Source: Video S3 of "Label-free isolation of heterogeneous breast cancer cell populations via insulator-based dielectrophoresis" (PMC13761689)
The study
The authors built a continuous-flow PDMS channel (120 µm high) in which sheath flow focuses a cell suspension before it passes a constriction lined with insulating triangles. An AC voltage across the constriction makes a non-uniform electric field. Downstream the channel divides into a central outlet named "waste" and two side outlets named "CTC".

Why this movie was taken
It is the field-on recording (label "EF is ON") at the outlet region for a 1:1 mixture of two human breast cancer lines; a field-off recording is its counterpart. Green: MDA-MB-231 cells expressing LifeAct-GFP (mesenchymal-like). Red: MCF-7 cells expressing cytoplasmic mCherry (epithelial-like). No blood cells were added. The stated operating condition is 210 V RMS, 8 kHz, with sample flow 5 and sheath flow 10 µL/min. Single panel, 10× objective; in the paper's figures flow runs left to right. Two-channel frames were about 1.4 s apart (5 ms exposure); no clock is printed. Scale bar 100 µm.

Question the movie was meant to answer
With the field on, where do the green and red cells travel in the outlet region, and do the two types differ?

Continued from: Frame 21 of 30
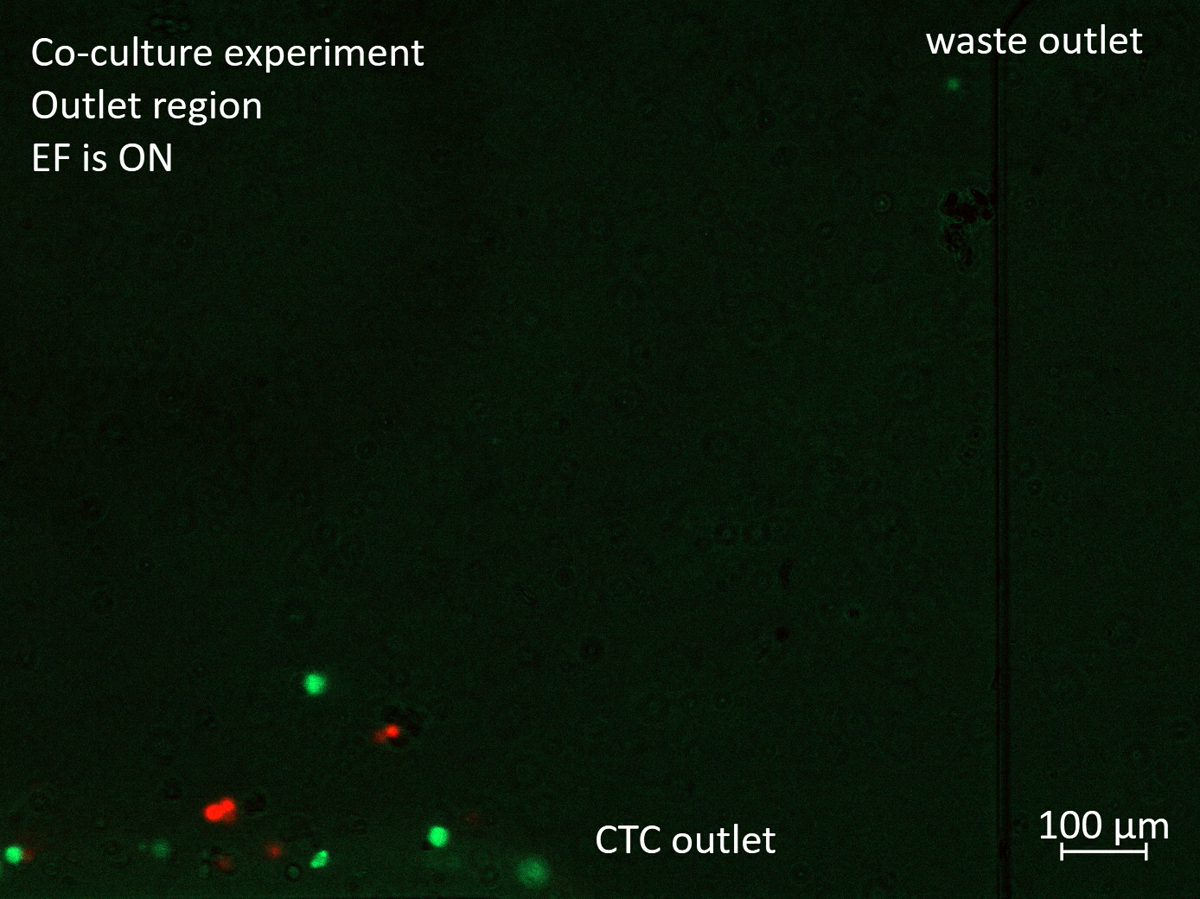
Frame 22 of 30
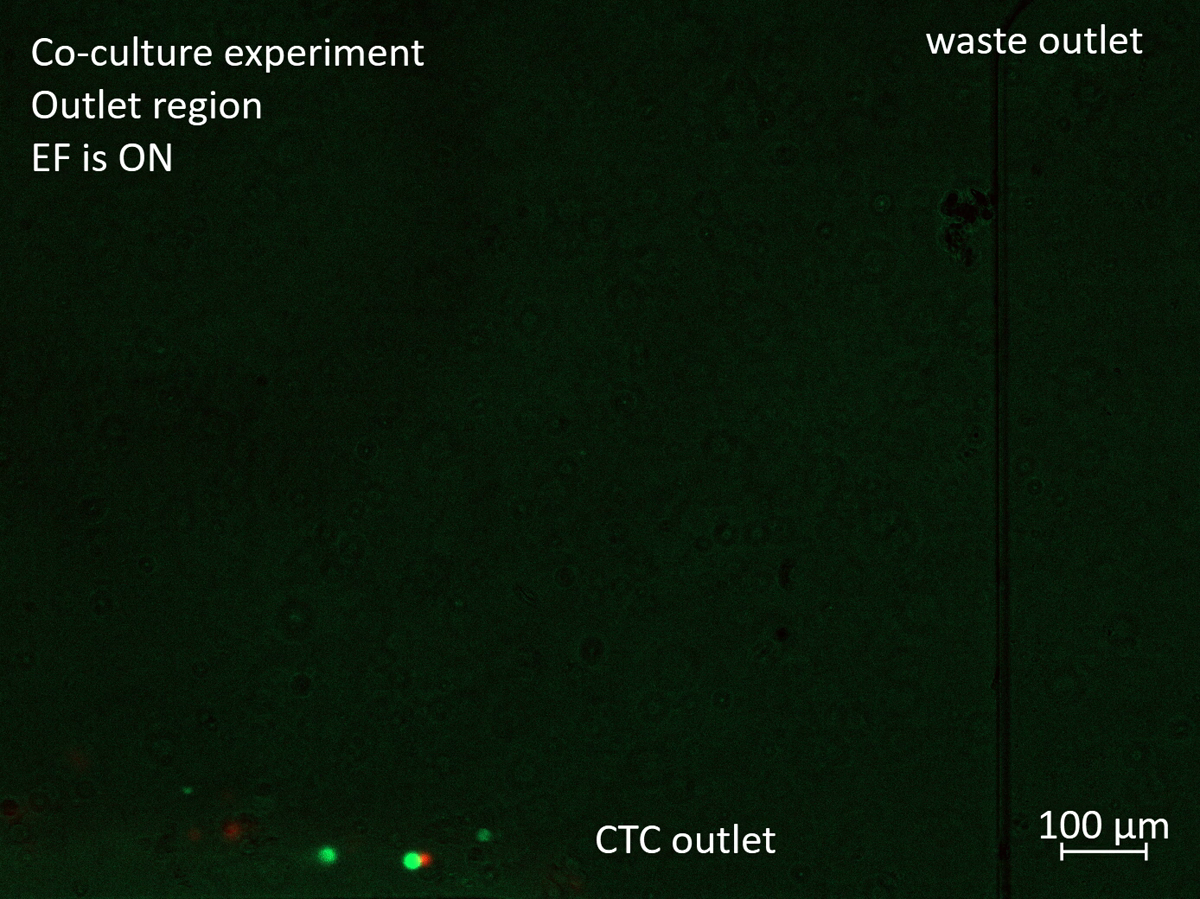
Flow clears the inner cells of frame 21, including its exceptional MDA-MB-231 cell, and the usual weak offset returns. Two bright, compact LifeAct-GFP cells hold the outermost lane, while dim MCF-7 bodies lie roughly 30 µm inward and, farther upstream, a barely visible one about 115 µm inward.

One of these MDA-MB-231 cells, about 20 µm across, appears to touch a bright mCherry body, about 12 µm wide, on its downstream side. The other bright LifeAct-GFP cell shows no such partner, so signal bleed-through is unlikely. A bound mixed pair is not established, however: the labels are recorded at different moments in moving fluid, so the MCF-7 cell had probably passed this point at another time. What the overlap does show is that a compact, bright MCF-7 cell can run in the outermost MDA-MB-231 lane, so the offset is a tendency rather than a boundary.

Faint mCherry overlaps dark bodies elsewhere, which is equally uninformative about whether those cells are dying. The LifeAct-GFP body at the waste outlet has gone, and no labelled cell replaces it.

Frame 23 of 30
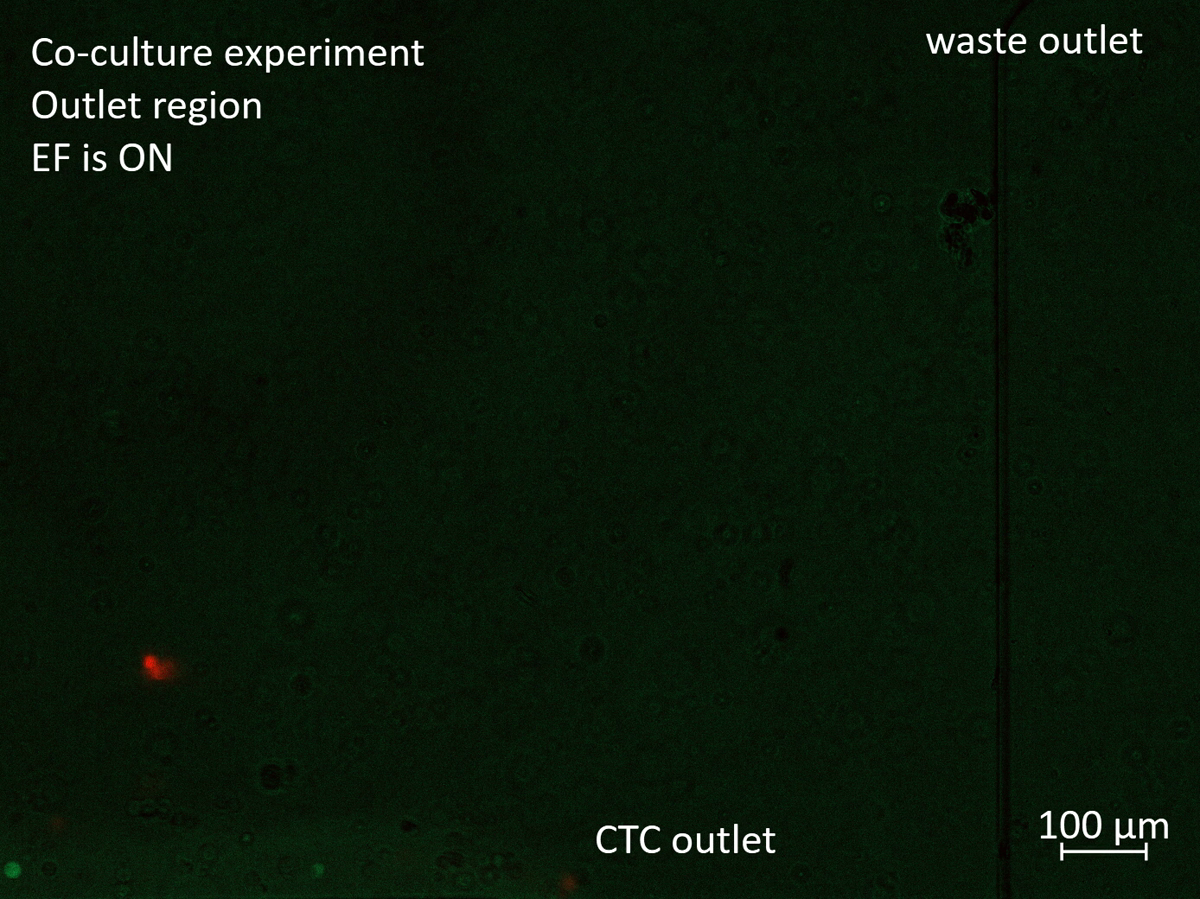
Flow carries an MCF-7 clump along an inner path, roughly 240 µm inward of the LifeAct-GFP MDA-MB-231 lane, and sweeps the bright outer-lane cells of frame 22 out of view. The clump is about 40 µm across, with a compact bright lobe and a broader, dimmer mCherry lobe on its downstream side. Similar uneven MCF-7 bodies ran inward in frames 1, 6 and 21, whereas the evenly bright doublet of frame 8 ran nearer the outer band. A guess is that a damaged member changes how the whole clump polarises and offsets the advantage of its volume. A partner tilted out of focus, or a central starting position, remains possible.

Nearer the CTC outlet, a dim MCF-7 body lies about 55 µm inward of a LifeAct-GFP cell at a similar point along the flow, keeping the usual weak offset. A rounded dark body without LifeAct-GFP, about 30 µm across, also travels between lanes; it may be an MCF-7 cell or pair whose mCherry was recorded at another moment. No labelled cell is evident on the waste side.

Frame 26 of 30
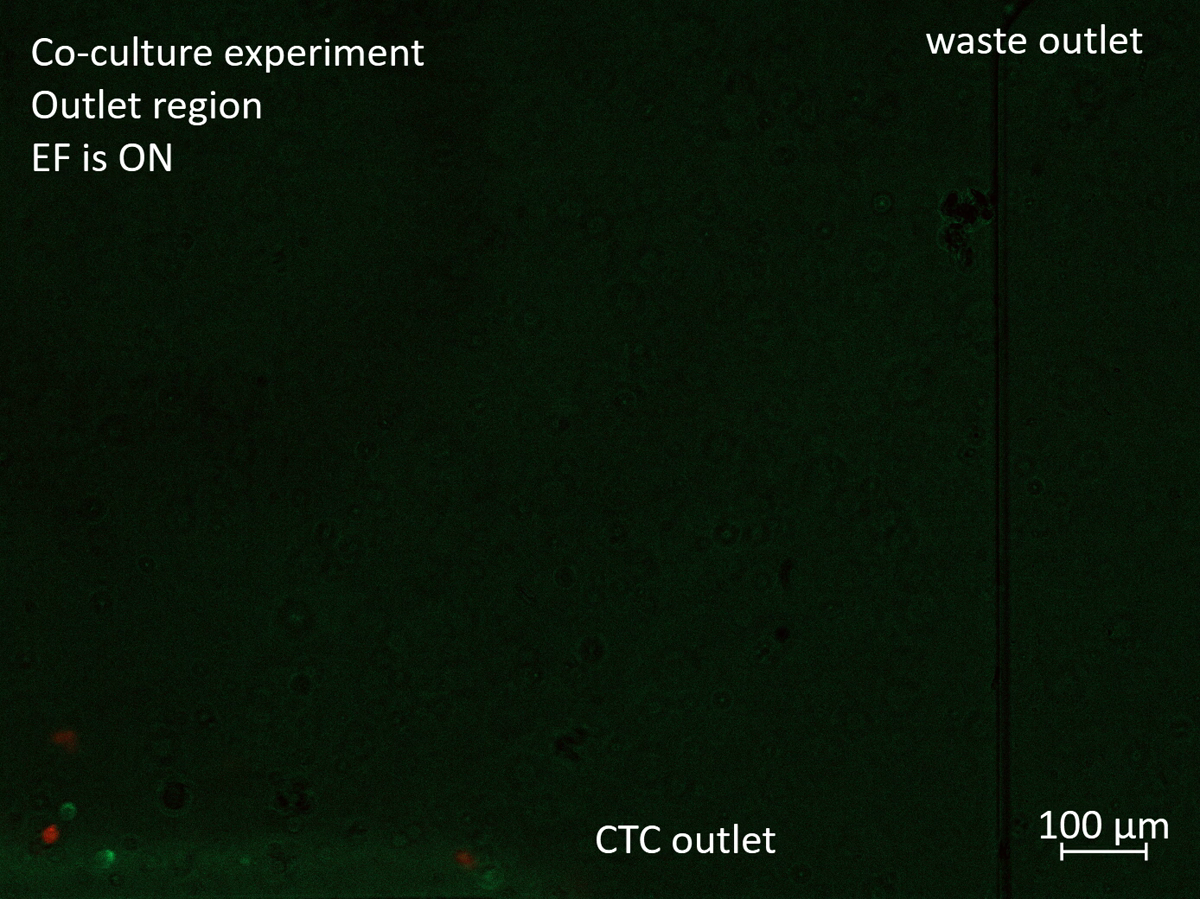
Flow carries through a burst of bright MDA-MB-231 cells, then a compact MCF-7 cluster, then a small mixed group in which the lanes interleave. The cluster, about 40 to 50 µm across with roughly four similarly bright mCherry lobes, ran some 230 µm inward of LifeAct-GFP cells slightly farther downstream. Because no lobe looked obviously leaky, it weakens my frame 23 guess that a damaged member keeps clumps inward; a central starting position or a different polarisability remains possible.

In the current group, one MDA-MB-231 cell runs about 25 µm inward of a bright MCF-7 body, while a dim MCF-7 body lies some 80 µm farther in. This MDA-MB-231 cell, about 20 µm across, has a brighter rim. LifeAct binds F-actin, so the rim could report the actin cortex of a rounded, suspended cell. It is weak evidence, because neighbouring dark bodies without LifeAct-GFP also show bright refractive rims in the transmitted light mixed into this image. Only a tiny LifeAct-GFP speck briefly appeared on the waste side, probably a fragment.

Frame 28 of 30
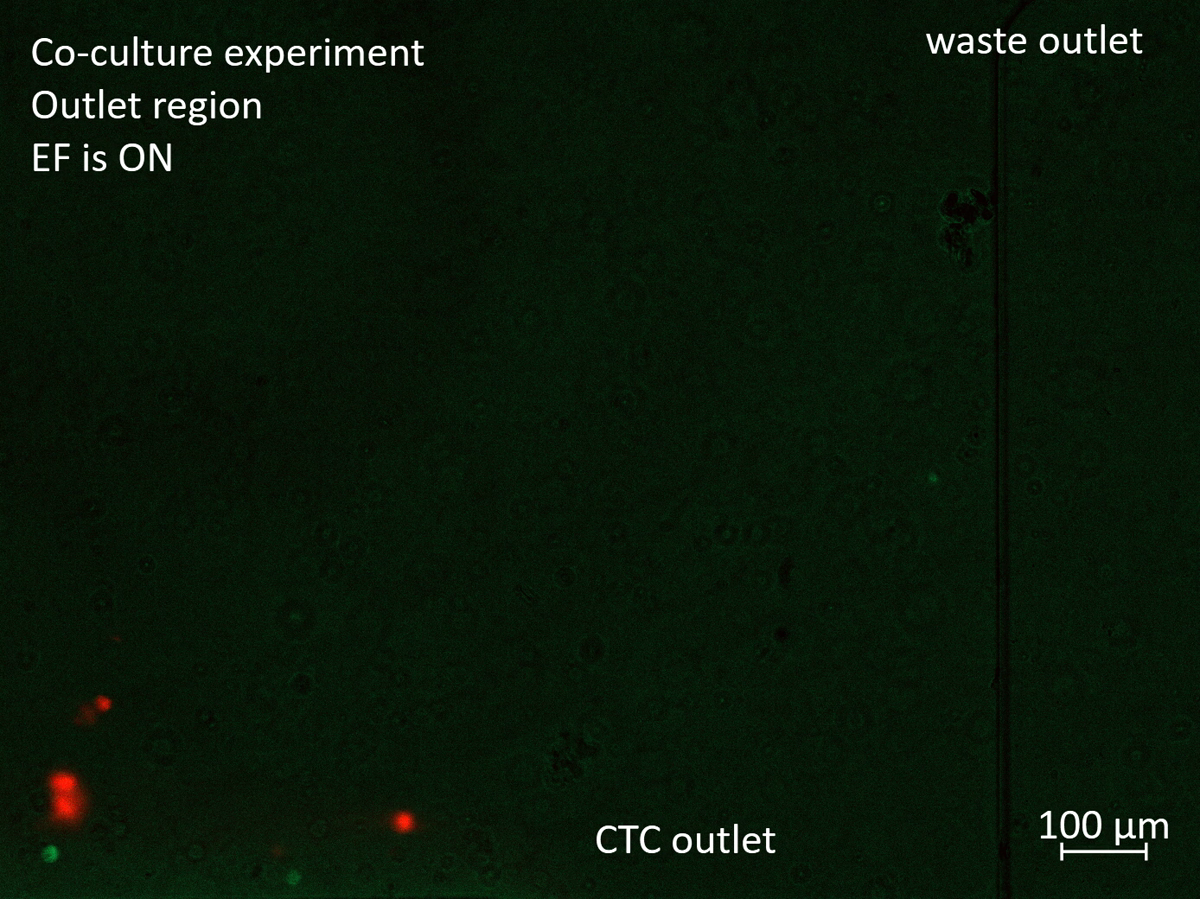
Flow carries a bright, compact MCF-7 cell, about 15 µm across, through mid-channel in the intervening frame, roughly 470 µm inward of a burst of MDA-MB-231 cells. It has evidently kept its cytoplasmic mCherry, so gross leakage is an unlikely reason for its path. A central starting position, missed exposure to the strongest field or weaker polarisation could explain it. It is gone by the current frame, so its outlet is unknown.

The usual offset then persists. A large, bright two-lobed MCF-7 body, probably a small cluster, runs about 65 µm inward of a LifeAct-GFP cell. A smaller MCF-7 pair, one bright and one dim, runs some 100 µm farther in at a similar point along the flow. This comparison fits volume-dependent deflection, and partly revives my frame 23 guess about damaged partners, but starting position would fit too. The LifeAct-GFP body near the dividing wall is under 10 µm, probably a fragment.

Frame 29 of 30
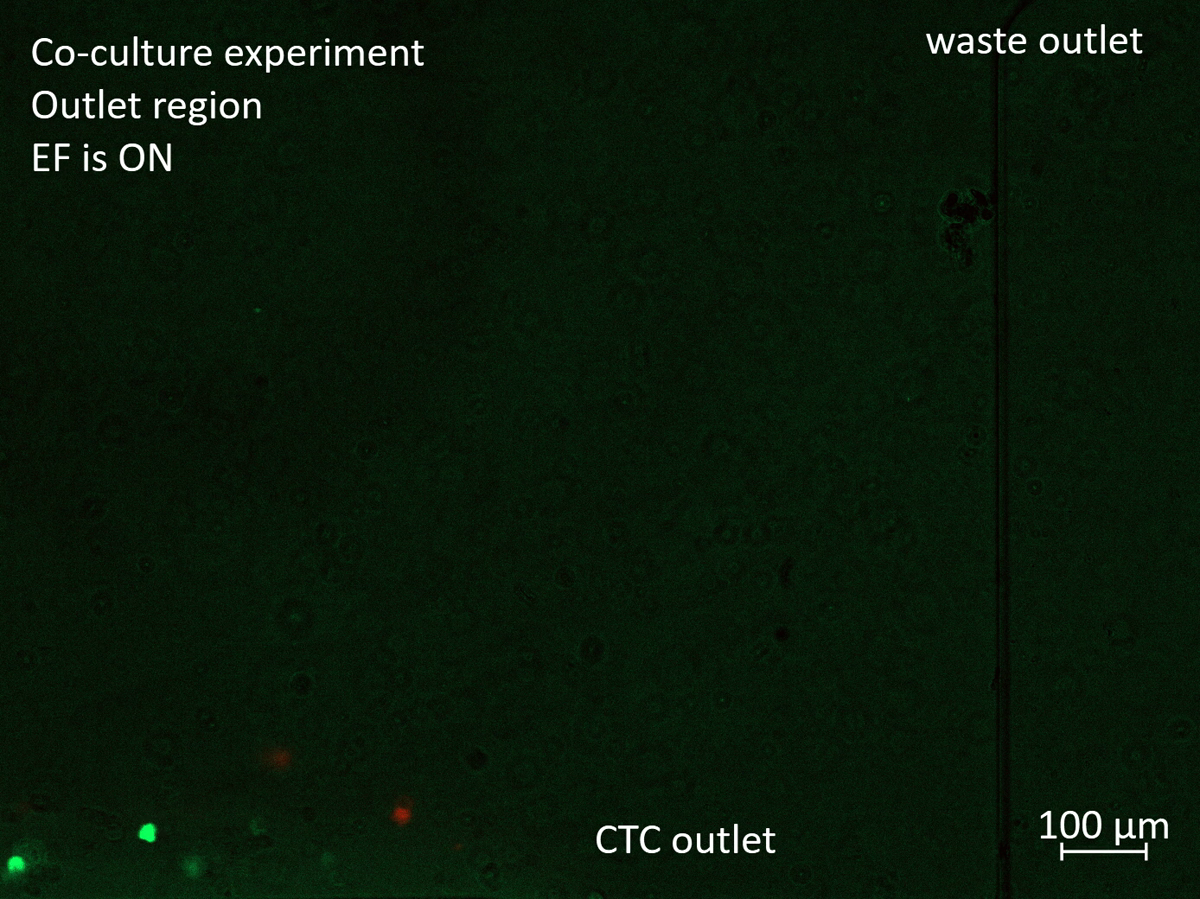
Flow sweeps out the large MCF-7 cluster and smaller pair and brings in a mostly MDA-MB-231 group, again with the weak offset between the lines. At similar points along the flow, two dim MCF-7 bodies lie roughly 55 and 80 µm inward of faint LifeAct-GFP bodies. The MDA-MB-231 cells are spread too: a bright one, about 20 µm across, runs some 35 µm inward of a dim neighbour. Differences in size, polarisability or starting position probably spread each line internally, so the lanes blur.

One MCF-7 body sits within about 10 µm of where a brighter one lay in frame 28. Its dimmer signal and added faint lobe suggest a different cell following nearly the same laminar path, though a briefly stuck cell that turned or lost mCherry cannot be excluded.

A new cell-sized dark body without LifeAct-GFP travels inward of most labelled cells; it may be an MCF-7 cell, since mCherry was recorded at another moment. No labelled cell is evident on the waste side.

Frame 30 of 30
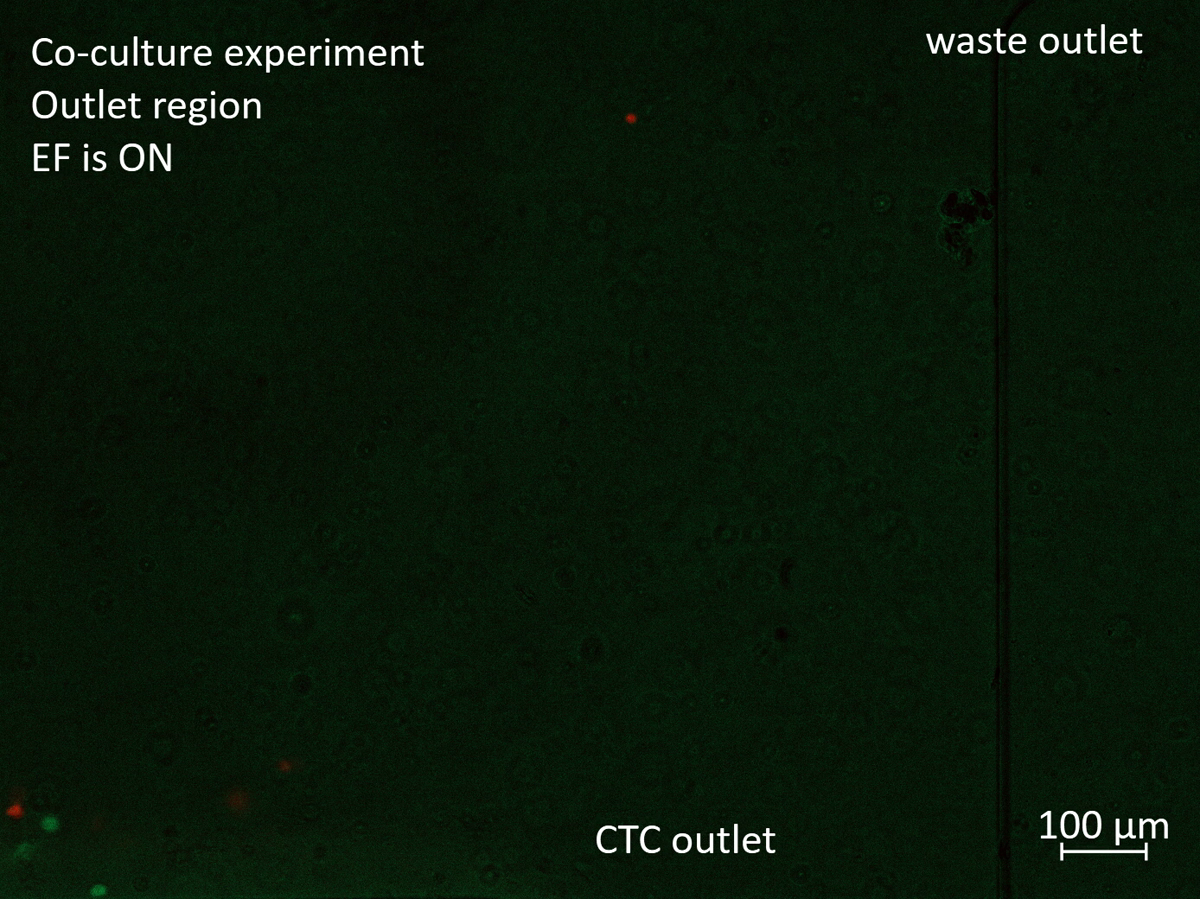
Flow carries a compact MCF-7 body, about 10 µm across, along the waste side as the movie ends, roughly 800 µm from the CTC-side cells. It is probably a small single cell. Its strong mCherry argues against gross leakage, so the membrane damage I considered for the dim waste-side pair in frame 19 is not needed to explain every escape. Small volume would weaken deflection, but a central starting position or weaker polarisation fits too; its entry into the outlet is not seen.

The usual weak offset persists on the CTC side: a bright MCF-7 body runs about 15 to 50 µm inward of two nearby LifeAct-GFP cells, and two dim MCF-7 bodies lie inward farther downstream.

Across the movie, both lines travel mainly on the CTC side, with MDA-MB-231 tending outward, lanes overlapping and a few bodies, most clearly MCF-7, straying to the waste side. In the field-off recording of the same region, nearly all cells of both lines instead follow the waste side. The field therefore accounts for the shared move to the CTC side, consistent with similar dielectrophoretic deflection of both lines.

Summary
Flow carries a mixed suspension of two breast cancer lines past an upstream constriction, where the AC field polarises the cells. The resulting dielectrophoretic force depends on cell volume, membrane capacitance and viability. The outlet region mainly displays paths already set upstream. Over about 41 s (estimated from frame number), successive uneven bursts of LifeAct-GFP MDA-MB-231 and mCherry MCF-7 cells travelled mostly along the CTC side. MDA-MB-231 cells tended to run outermost, with MCF-7 cells about 55 µm inward at the median, but the offset nearly closed at about 17 s (frame 13) and one MDA-MB-231 cell ran innermost at about 28 s (frame 21). MCF-7 clusters and a body about 50 µm wide (about 8 s, frame 7) also took inner paths, so volume alone did not set the route. A few bodies strayed to the waste side: a raft of a dozen or so cells without LifeAct-GFP, probably MCF-7, then two dim MCF-7 bodies, both shortly before about 25 s (frame 19), and a compact MCF-7 body at about 41 s (frame 30).

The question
Largely answered. With the field on, both lines travel mainly on the CTC side (109 of 116 MCF-7 and 103 of 108 MDA-MB-231 detections). In the field-off recording of the same region, nearly all (266 of 272 and 185 of 188) follow the waste side, so the field accounts for the shared deflection. The lines differ in tendency: MCF-7 ran inward of MDA-MB-231 in 25 of 28 comparable frames, with overlapping lanes (frames 13, 21, 26). A smaller offset of the same sense, about 30 µm and cut by the edge of view, exists with the field off, so starting position may explain part of it. Waste-side strays were few; LifeAct-GFP bodies there were small or dim (frames 7, 21). Individuals could not be tracked between frames, the second CTC outlet was not identified in view, and some inner bodies left unseen. The two labels appear to be recorded at different moments, so lanes can be compared but pairings cannot.

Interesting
1. MCF-7 clusters ran inward despite their volume (frames 20, 23, 26). With the field off, the largest MCF-7 bodies also ran closer to mid-channel (only ten such bodies), so clusters may start centrally; altered polarisation remains possible. Compare E-cadherin-dissociated cells with intact clusters, adding a viability dye and tracking from upstream of the constriction, field on and off.

2. A diffuse glow followed the outermost lane into the CTC outlet, brightening at about 16–17 s (frames 12–13), and was absent with the field off. That it is there is fairly sure; leakage of fluorescent protein from cells damaged at the constriction is a guess, and out-of-focus cells could contribute. Measuring free GFP and mCherry in cell-free effluent, with a membrane-impermeant dye, field on and off, would test this.

3. Dark clumps without LifeAct-GFP travelled on the CTC side with the field on and on the waste side with it off, as the labelled cells do. They are probably MCF-7 clusters seen when mCherry was not being recorded, as MCF-7 bodies cast no silhouette at their mCherry positions; dead cells cannot be excluded. Simultaneous two-channel imaging with transmitted light, plus a viability dye, would identify them and show whether apparent mixed pairs (frame 22) are real.

